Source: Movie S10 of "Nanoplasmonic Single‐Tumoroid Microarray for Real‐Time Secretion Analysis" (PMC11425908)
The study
The authors place single colorectal cancer tumoroids in microwells on a gold nanohole biosensor and follow VEGF-A secretion, size and movement under normoxia, hypoxia, or hypoxia after actinomycin D pre-treatment.

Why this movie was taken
It is the untreated normoxia recording for tumoroids from patient NS, one of three patients. It is label-free, greyscale bright-field imaging with a 10x objective at 37 °C; no fluorescent marker is used. The view is cropped to one PDMS unit: a central tumoroid well holding one tumoroid, joined on each side by a channel of micropillars to a smaller detection well. The pillars are meant to keep cells and debris out of the detection wells. The pale vertical stripe over the left detection well is probably the spectrometer slit position (not labelled in the frames). 124 frames, about 10 min apart; the printed clock runs from 0 to 20.54 hr. Scale bar 100 µm.

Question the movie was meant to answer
Do the size, shape and position of the tumoroid change over the recording, and if so how?

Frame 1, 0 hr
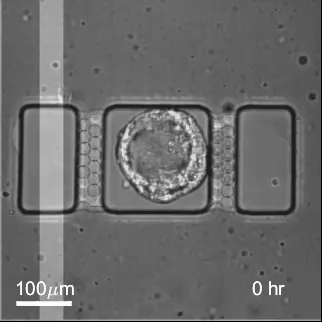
The tumoroid is a ball of patient-derived colorectal cancer epithelium, and here it looks cystic. A bright, granular rim of tightly packed cells encloses a smoother, greyer centre that is probably a fluid-filled lumen with a few rounded cells or fragments in it, although bright-field cannot exclude a thinner or compacted core. In other intestinal organoids, epithelial cells joined by tight junctions secrete ions and fluid into the lumen, largely through the chloride channel CFTR (PMC10937908), and this stretches the wall, while actomyosin contraction and cell-cell adhesion resist. Size and shape therefore reflect the balance of fluid transport, tension, growth and cell loss. Which face is apical is unknown here: unattached colorectal cancer colonies often turn their apical side outward (PMC6519031). The cells can also secrete VEGF-A, which would diffuse between the micropillars to the gold sensor while the cells stay behind.

This untreated normoxic recording asks how the tumoroid behaves without hypoxia or transcriptional block. At the start it is about 165–170 µm across and nearly fills its roughly 190 µm well, so it has little room to expand or move. It rests against the upper wall and one of the two walls that face a pillar channel; that one is called the pillar side in these notes, and the opposite one, which also faces pillars, the free side. Its outer edge is continuous and sharply defined, slightly angular at the free side, with only one small round body, perhaps a shed cell, beside it. The epithelium thus appears intact and probably inflated; one frame cannot show whether it is growing or secreting.

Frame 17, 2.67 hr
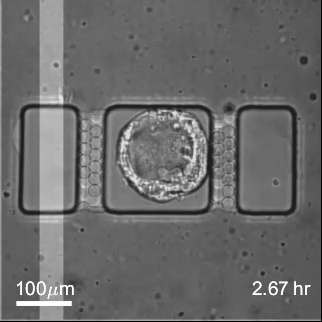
The tumoroid holds its overall size, shape and place for these 2.67 hours while its inside rearranges. Its outline still spans about 165 µm and rests against the same two walls, so any growth or net fluid gain is too small to see here.

The change is at the inner face of the epithelium. A lobed body at the lower edge of the presumed lumen, faint at the start, becomes clearly outlined by about 1.3 hours and stays there. A dark, knobbly cluster then builds on the inner wall nearest the right-hand pillars, while the small round bodies beside it lose definition. Cells or cell fragments are probably bulging or being extruded inward, as colorectal organoids commonly do with dying cells. Wall folding, or slow rotation bringing other cells into focus, could look similar. These bodies' relief against the smooth centre favours a fluid-filled lumen. The small body outside is no longer distinct, but no cells visibly spread from the outer edge.

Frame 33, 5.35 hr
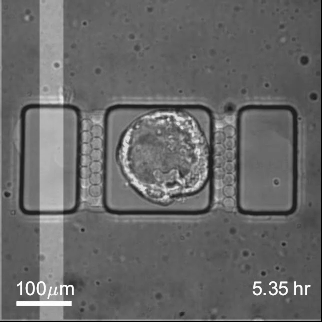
The tumoroid starts to slip off the upper wall while its epithelium remodels locally. From about 4 hours it moves roughly 5 µm away from that wall as one unit, still against the pillar-side wall and still about 165 µm wide. The lower tip is carried along by this shift, a shallow indentation forms beside it, and the upper shoulder on the pillar side flattens slightly, so the outline becomes less round. Uneven actomyosin tension or local cell rearrangement probably bends the wall this way; uniform swelling would enlarge the whole outline. The shift itself could be weakening adhesion or passive drift.

Inside, the lobed body persists, and from about 4 hours a dark cleft deepens beneath it, suggesting a fold or a cell cluster separating from the wall. The dark cluster facing the right-hand pillars breaks up and fades by 5.35 hours, while small round bodies become clearer nearby. Cell extrusion or fragmentation into the lumen could explain this, but so could rotation or a focus change. The rim looks thinner along the top and lower left, hinting at stretching, yet the outer boundary stays continuous, without visible collapse or cell spreading.

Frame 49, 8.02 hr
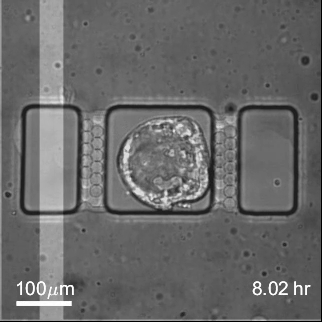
The tumoroid has become mobile inside its well, moving as one unit. Near 6.2 hours it jumps about 5 µm off the pillar-side wall within 10 minutes, reaches about 10 µm by roughly 6.7–7.2 hours, then returns. Between about 7.4 and 8 hours it drops a further 12 µm or so from the upper wall, and its tip comes to rest against the opposite one. The lobed body and tip keep their relative positions, which suggests the body is attached to the wall. The ball turns by only about 4° and back, so in-plane rotation is a weak explanation for the earlier internal changes. Uneven contraction and changing adhesion could drive the shifts, but passive drift in the medium could too.

The epithelium also deforms locally: a rounded knob stands out at the tip by 6.7 hours, the neighbouring notch deepens, and small bodies collect there. They are probably blebs, shed cells or debris. Bright clumps sharpen inside and at the upper shoulder, perhaps from extrusion or refocusing. The tumoroid remains about 165 µm wide, so the wall probably still holds lumen volume without measurable growth or collapse.

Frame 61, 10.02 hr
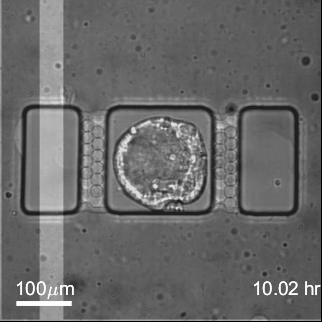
The tumoroid turns, rounds up and lets go of the pillar-side wall, again without a measurable change in size (about 165 µm). Between about 8.2 and 9.2 hours it rotates roughly 8° clockwise, then turns back about 3°. A gap opens on the pillar side by about 8.7 hours and remains, and by 10 hours the rim has moved about 10 µm toward the free side. The flattened flank and blunt tip smooth into a rounder contour, leaving a small pit that holds the granular cluster. Even tension with maintained lumen pressure would round an epithelium this way, and losing wall contact probably helps. The turn could be active or a passive roll along the lower wall.

In the last 10 minutes the rim shifts about 5 µm diagonally, toward the free side and slightly up from the lower wall. The round body in the presumed lumen follows less than half of this, so reshaping or slight out-of-plane rolling probably contributes.

The lobed body turns angular by about 9 hours, then largely fades by 10 hours. Compact bright bodies appear in the rim and inside from about 9.3 hours, and the pillar-side rim looks broader and more granular. Cell rounding, death or extrusion could explain this, as could refocusing. The outer edge shows no visible rupture or collapse.

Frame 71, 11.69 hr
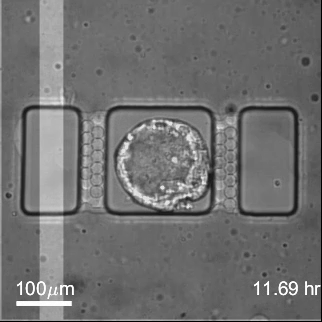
The tumoroid turns in place and then swings back against the pillar-side wall, bending again instead of staying round. It rotates about 11° counterclockwise by 11 hours, mostly in two abrupt 10-minute steps near 10.5 and 11 hours, which carry the lower flank across the gap. It then moves some 5 µm toward the wall, reaching it by about 11.2 hours, while the opposite edge shifts the same way. This is mainly displacement and reshaping, with little sign of net swelling.

The rim, notch and granular cluster turn together: a bright rim body slides down the free side, while the pit and the bright body above it move toward the pillars. The round body in the presumed lumen moves with the tissue in the larger shifts, so here it behaves as if attached or carried. Such quick turns could come from uneven contraction and wall adhesion, or from a nudge by the medium or stage.

The pit opens into a deeper notch that still holds the granular cluster. Beside it, the wall looks thick and lumpy, perhaps from crowding or folding. The upper shoulder turns angular by 11.2 hours, then smooths by 11.7, so this deformation is reversible. The outer edge shows no obvious rupture.

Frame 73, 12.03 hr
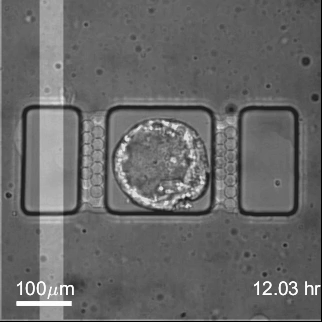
The tumoroid lets go of the pillar-side wall again, reversing the recent swing within about 20 minutes. Its whole outline shifts roughly 5 µm toward the free side, much of it in the first 10 minutes, opening a narrow gap while the lower wall contact stays. Such easy release suggests weak or short-lived adhesion on that flank, though drift remains possible. Size is unchanged within error.

The notch and its granular cluster travel with the epithelium, so the indentation persists without wall contact and is probably held by the tissue itself. The round body in the presumed lumen lags, moving only 2–3 µm, which again suggests loose or out-of-plane material.

On the pillar-side shoulder, the bright inner rim moves inward more than the outer edge, widening the grey band between them, and a small nick appears in the contour. Local folding or rolling probably explains this. The lobed body, faded at 10 hours, is distinct again, favouring a depth or focus change over its loss.

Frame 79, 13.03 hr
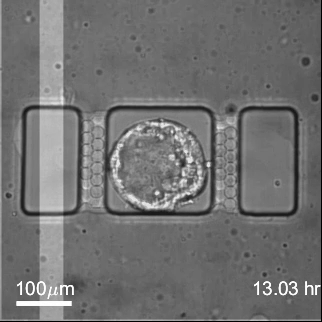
The tumoroid turns once more, touches the pillar-side wall again, then crosses its well to rest against the opposite wall. Between about 12.2 and 12.4 hours it rotates roughly 7° counterclockwise within 10 minutes, and by about 12.5 hours its flank is back against the pillar-side wall. It then moves about 12 µm toward the free side in two 10-minute steps, the larger ending near 12.9 hours, and stays there. Contraction or sudden loss of adhesion could produce so abrupt a shift, as could a push from the medium or stage. The diameter is still about 170 µm, with no clear growth or collapse.

The pillar-side flank also rounds up, opening the notch into a broad step. The granular cluster moves with the tissue through both the turn and the crossing, so it is attached to the epithelium, or at least carried by it. A small bright body appears at the pillar-side wall as the flank leaves and stays behind there, perhaps a shed cell or debris newly exposed.

Inside, the lobed body loses its outline and the pillar-side rim becomes broader and more granular, with separate round bodies. Cells may be rounding up or detaching inward, though rolling would look similar. A small bump on the top edge, clear since about 12.5 hours, moves with the epithelium and may be a bleb or extruding cell.

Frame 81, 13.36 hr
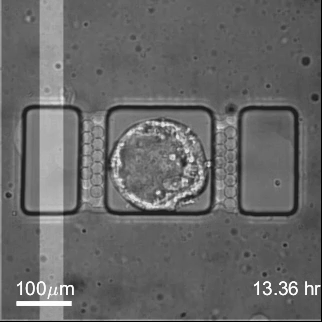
The tumoroid settles after its abrupt crossing. It stays against the free-side and lower walls with its size, rounded pillar-side flank and broad step essentially unchanged, and any remaining shift is only 1–2 µm. The flank does not spring back toward the pillars, so the quick step was not a brief twitch. The epithelium has probably reached a temporary balance of tension, lumen pressure and wall contact, or simply come to rest after drifting.

Inside, the lobed body near the step regains a smooth oval outline by 13.36 hours, so its fading at 13.03 hours was not loss or breakup. It is probably a persistent fold or cell cluster on the inner wall that moves in and out of focus; the micropillars also change slightly in appearance, which favours a small focus shift over remodelling. The pillar-side rim stays broad and granular, while the outer edge remains continuous. The granular cluster and the small body at the pillar-side wall stay in place, with no clear new shedding.

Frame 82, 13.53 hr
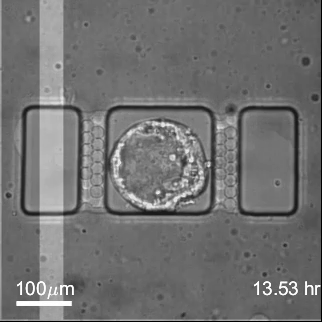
The tumoroid stays at rest in these 10 minutes. It is still about 170 µm across and leans on the free-side and lower walls, with its step-shaped indentation unchanged. The abrupt crossing near 13 hours has therefore given way to a pause of about half an hour, with no rebound toward the pillars. A steady balance of wall tension, lumen pressure and contact could hold it there, as could simple lack of drift.

The upper pillar-side shoulder looks slightly flatter and more granular, perhaps from a small local bend in the epithelium, but the difference is too slight to call remodelling. Inside, the lobed body's outline softens again while the bright bodies within and beside it keep their places, which fits small focus or depth changes better than breakup. The granular cluster and the small body at the pillar-side wall also stay put, so there is no sign of new shedding or rupture.

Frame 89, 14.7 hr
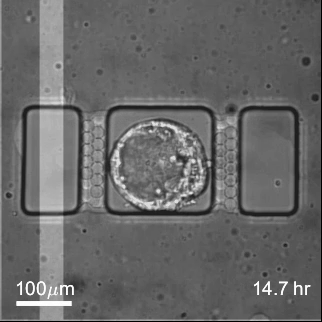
The tumoroid stays parked against the free-side and lower walls for over an hour, with almost no change in its outer form. The upper pillar-side shoulder smooths slightly, but the lower flank and the notch stay within about 1 µm of where they were, and the diameter remains about 170–175 µm. It neither turns nor slides, a clear contrast with its restlessness before 13 hours. The wall may be wedged or adherent now, with tension and lumen pressure in balance, or nothing may be pushing it.

Inside, a dark patch beside the bright round body becomes a compact knob projecting from the pillar-side wall, and the rim next to it forms a bright, elongated band by about 14.4 hours. Cells may be bunching or bulging into the lumen, or a wall fold may be turning edge-on. The lobed body is sharply outlined again, so it has persisted, but its sharpening suggests that depth or focus contributes. The outer edge remains continuous, with no visible rupture or cell spreading.

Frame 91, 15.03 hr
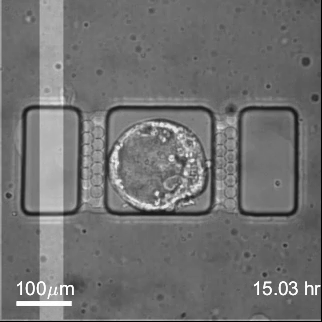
The tumoroid eases about 2 µm further toward the free side without turning. The lower pillar-side flank, the step and the granular cluster beside it keep nearly the same arrangement, changing by about 1 µm. The diameter remains about 170–175 µm, so this is a small displacement, not shrinkage. Settling into closer wall contact could produce it, as could slight rolling, drift or a focus change.

Inside, the lobed body becomes a clear oval ring. The bright, elongated band along the pillar-side wall breaks into granules, and the dark knob beside it looks less compact, so that bunching was short-lived or an effect of orientation. Small round bodies near the top wall also become clearer, and one of them comes to lie about 4–5 µm deeper in the presumed lumen, although focus changes too. It may be a rounded cell or fragment detaching inward. The outer edge stays continuous, with no visible collapse.

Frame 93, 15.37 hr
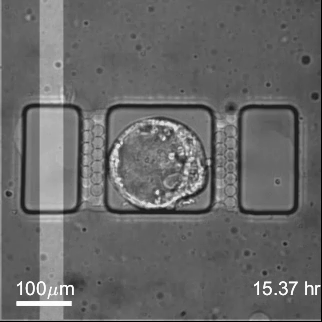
The tumoroid keeps its position and size over these 20 minutes, so the small shift toward the free side seen at 15.03 hours has stopped. It remains about 170–175 µm across and in contact with the free-side and lower walls; its apparent rise is almost entirely matched by the well and pillars, so it is stage drift rather than migration.

Only the notch region changes slightly. The lower pillar-side epithelium straightens into a smoother, slanted edge with a clearer gap between it and the granular cluster, which stays put. The indentation is thus maintained, perhaps by local tension in the wall, although a small focus change could also sharpen this edge.

Inside, the lobed body remains a closed oval, and small round bodies above the dark knob become more distinct. These are probably rounded cells or fragments at the inner wall coming into focus; new extrusion cannot be excluded. The outer edge shows no visible rupture or cell spreading.

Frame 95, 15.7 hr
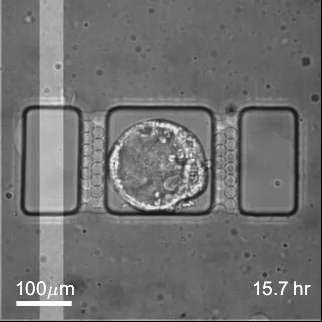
The tumoroid keeps its size and its resting place for another 20 minutes, so the pause against the free-side and lower walls continues. The epithelium still spans about 170–175 µm, and its apparent downward movement is matched by the well and pillars, so it is stage drift. The lower pillar-side flank bulges outward by only 1–2 µm at most, too little to show that the notch is relaxing.

Inside, the pillar-side wall develops a bright-edged, dark-grained patch beside the dark knob by 15.53 hours, which persists. The lobed body's closed oval narrows into a hooked outline by 15.7 hours, and a faint pale body appears in the presumed lumen toward the lower free side. Local folding, cell rounding or loose luminal material changing depth could explain these changes, as could a small focus shift. The outer edge stays continuous, so any such remodelling occurs without visible collapse or loss of volume.

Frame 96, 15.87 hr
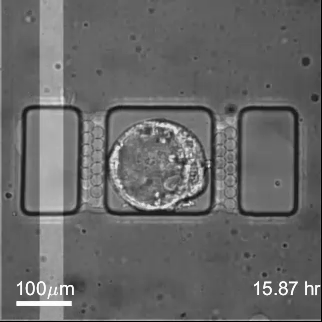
The tumoroid stays at rest for another 10 minutes, with no measurable change in size, outline or position. The epithelium still spans about 170–175 µm and leans on the free-side and lower walls, and the notch keeps its slanted edge. Wall tension and lumen pressure thus appear balanced, or nothing is pushing the tumoroid. The granular cluster and the small body at the pillar-side wall also stay put, with no visible new shedding.

Inside, the lobed body fills out from a hook to a fuller oval, so its narrowing at 15.7 hours was probably a change of depth or focus rather than remodelling. The dark-grained patch in the pillar-side wall persists, which fits a real fold or group of rounded cells better than flicker. Bright bodies near the upper wall dim, and a small dark spot becomes clearer in the presumed lumen toward the lower free side; loose fragments shifting depth could explain both, as could refocusing.

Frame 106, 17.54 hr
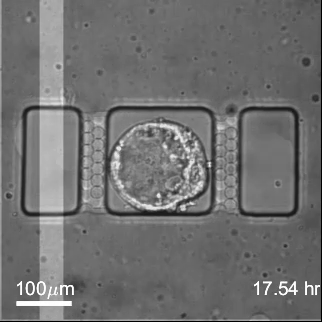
The tumoroid keeps its size and resting place while the inner face of its epithelium reorganises. It still spans about 170–175 µm against the free-side and lower walls. The whole ball moves only 1–2 µm toward the pillar side, too little to call expansion.

The clearest motion is inside: a bright round body beneath the upper wall travels about 9 µm deeper into the presumed lumen, while the outer wall above it stays still. A rounded or dying cell leaving the epithelium, or one on a lengthening stalk, could move this way, and an inner fold could too; whole-body drift could not.

By about 16.7 hours, the bright inner rim on the upper pillar side begins to form a continuous arc. By 17.54 hours the arc runs down that flank, with a broad granular layer outside it, and the dark knob has lost its outline. The wall is probably folding or thickening as cells rearrange, though slight rolling could turn a fold edge-on. The lobed body fades to a thin, angular ring but persists, so focus or depth still contributes.

Outside the notch, a bright round body appears in the granular cluster by 16.37 hours and stays. It may be a newly shed cell or a bleb, or older debris that shifted into view. The top bump stands out more clearly, but the outer edge shows no visible rupture or cell spreading.

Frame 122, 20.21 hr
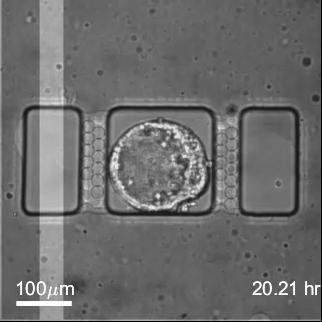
The tumoroid ends this stretch with its outer form almost unchanged, though the inner face of its epithelium keeps rearranging. It remains about 175 µm across against the free-side and lower walls, with the notch intact. Any expansion since the start is at most a few percent, close to measurement error, so the epithelium probably still holds its lumen volume.

The bright round body that had been leaving the upper wall moves about 6–7 µm deeper by 18 hours, coming to lie close to the older round body, then retreats by about 10 µm by 20 hours. A body that goes in and comes back is more likely tethered to the wall, or on a flexing fold, than floating free.

The continuous arc along the pillar-side wall gradually becomes granular, and by 20.21 hours dark knobbly material again projects beside it. The arc was therefore not lasting thickening, and the knob's earlier disappearance was probably a change of shape or depth rather than loss. The lobed body shrinks to a small, indistinct ring by the end, so it may be turning or breaking up. A ring-like body in the upper pillar-side wall from about 18.4 hours, and a bright body near the lower free-side rim from 18 hours, both persist. They may be rounded or dying cells, although rolling or refocusing could also reveal them. No rupture or outward spreading is visible.

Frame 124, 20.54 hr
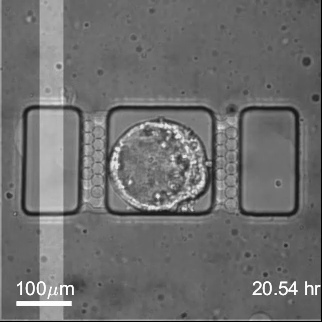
The tumoroid ends the recording at rest, with its epithelium bending slightly at the notch. It still spans about 175 µm against the free-side and lower walls. The lower pillar-side flank looks a little more rounded and the step beside it slightly sharper, a difference of only 1–2 µm that could reflect local tension or focus. Beside it, the granular cluster's projecting arm breaks into separate grains by 20.38 hours, and the cluster is more compact by 20.54 hours. The cluster travelled with the tissue earlier, so fragments may now be coming loose from it or settling.

Inside, the dark knob, the small ring left from the lobed body and the ring-like body in the upper pillar-side wall all persist, so no new extrusion is evident.

Over 20.5 hours, then, this untreated epithelium kept its size nearly constant while it shifted, turned, bent and rearranged inside, restless from about 6 to 13 hours and quiet before and after. Lumen pressure and wall tension probably stayed balanced. Passive drift may explain some of the movement, and these images cannot show VEGF-A secretion.

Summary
This tumoroid is a closed ball of patient-derived colorectal cancer epithelium, probably around a fluid-filled lumen. In other intestinal organoids, ion and fluid secretion inflates the lumen (PMC10937908) while cell adhesion and actomyosin tension resist it. Here the epithelium stayed intact for 20.5 hours and changed mainly in position, orientation, contour and inner surface. By 2.67 hr, cells or fragments seemed to bulge inward. By 5.35 hr the outer wall had begun to indent and the ball had slipped about 5 µm off the upper wall. Between about 6 and 8 hr it left and regained the pillar-side wall and dropped to the lower wall. It turned about 8° one way, rounded up by 10.02 hr, then turned roughly 20° the other way by about 13 hr, in steps of up to 7°, touching the pillar-side wall on the way. Between 12.5 and 12.9 hr it moved about 12 µm to the opposite wall, where it stayed. From then on its inner face kept rearranging: knobs and folds came and went, partly through changes of depth or focus, while one round body moved over 20 µm from the upper wall into the presumed lumen by 18 hr, then part of the way back. No rupture, collapse or outward cell spreading was visible. Contraction, adhesion changes or passive drift could each explain the movement.

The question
The movie answers this partly. Position clearly changed: relative to the well, the tumoroid's centre moved roughly 25 µm diagonally, from two adjacent walls (0 hr) to the two opposite ones (13.53–20.54 hr), in steps separated by pauses, and it ended turned by about 13–16°. Shape changed modestly: it rounded at 10.02 hr, and a step-shaped notch is plain at 13.53, 15.7 and 20.54 hr. Size barely changed: width along the channel axis rose by about 13 µm while the perpendicular diameter fell by about 5 µm. The mean diameter rose only about 3%, close to measurement error and partly explicable by rolling or flattening. The same patient's hypoxic tumoroid, which started smaller, widened by about 15% in a similar time, so near-constant size is not a limit of the device. A single plane cannot give volume, and the cause of movement remains unresolved.

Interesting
1. The epithelium becomes lopsided: the pillar-side wall is broad and granular at 13.53–20.54 hr, while the opposite rim stays thin. This could mean crowding, folding or cell death on one side. The asymmetry is fairly certain, its cause is not. Confocal stacks with membrane and caspase-3/7 dyes would separate these.

2. The tumoroid moves and turns in abrupt steps, restless from about 6 to 13 hr, then rests for over seven hours. Contact may be weak at first and adhesion or wedging may hold it later. The same patient's hypoxic tumoroids, with and without actinomycin D, also travel tens of micrometres in their wells, so the movement is neither special to normoxia nor clearly dependent on new transcription, and passive motion stays plausible. Its steps here do not coincide with measured stage jitter, though jolts between images would be missed. Beads or fixed tumoroids in neighbouring wells would reveal drift, and blebbistatin or integrin blockade would test contraction and adhesion.

3. The notch outlasts wall contact and turns with the tissue, carrying the granular cluster beside it, so it is probably held by local tension or a stiff patch of tissue. I am fairly sure it is a tissue feature. Actin and myosin imaging with local laser ablation would test this.

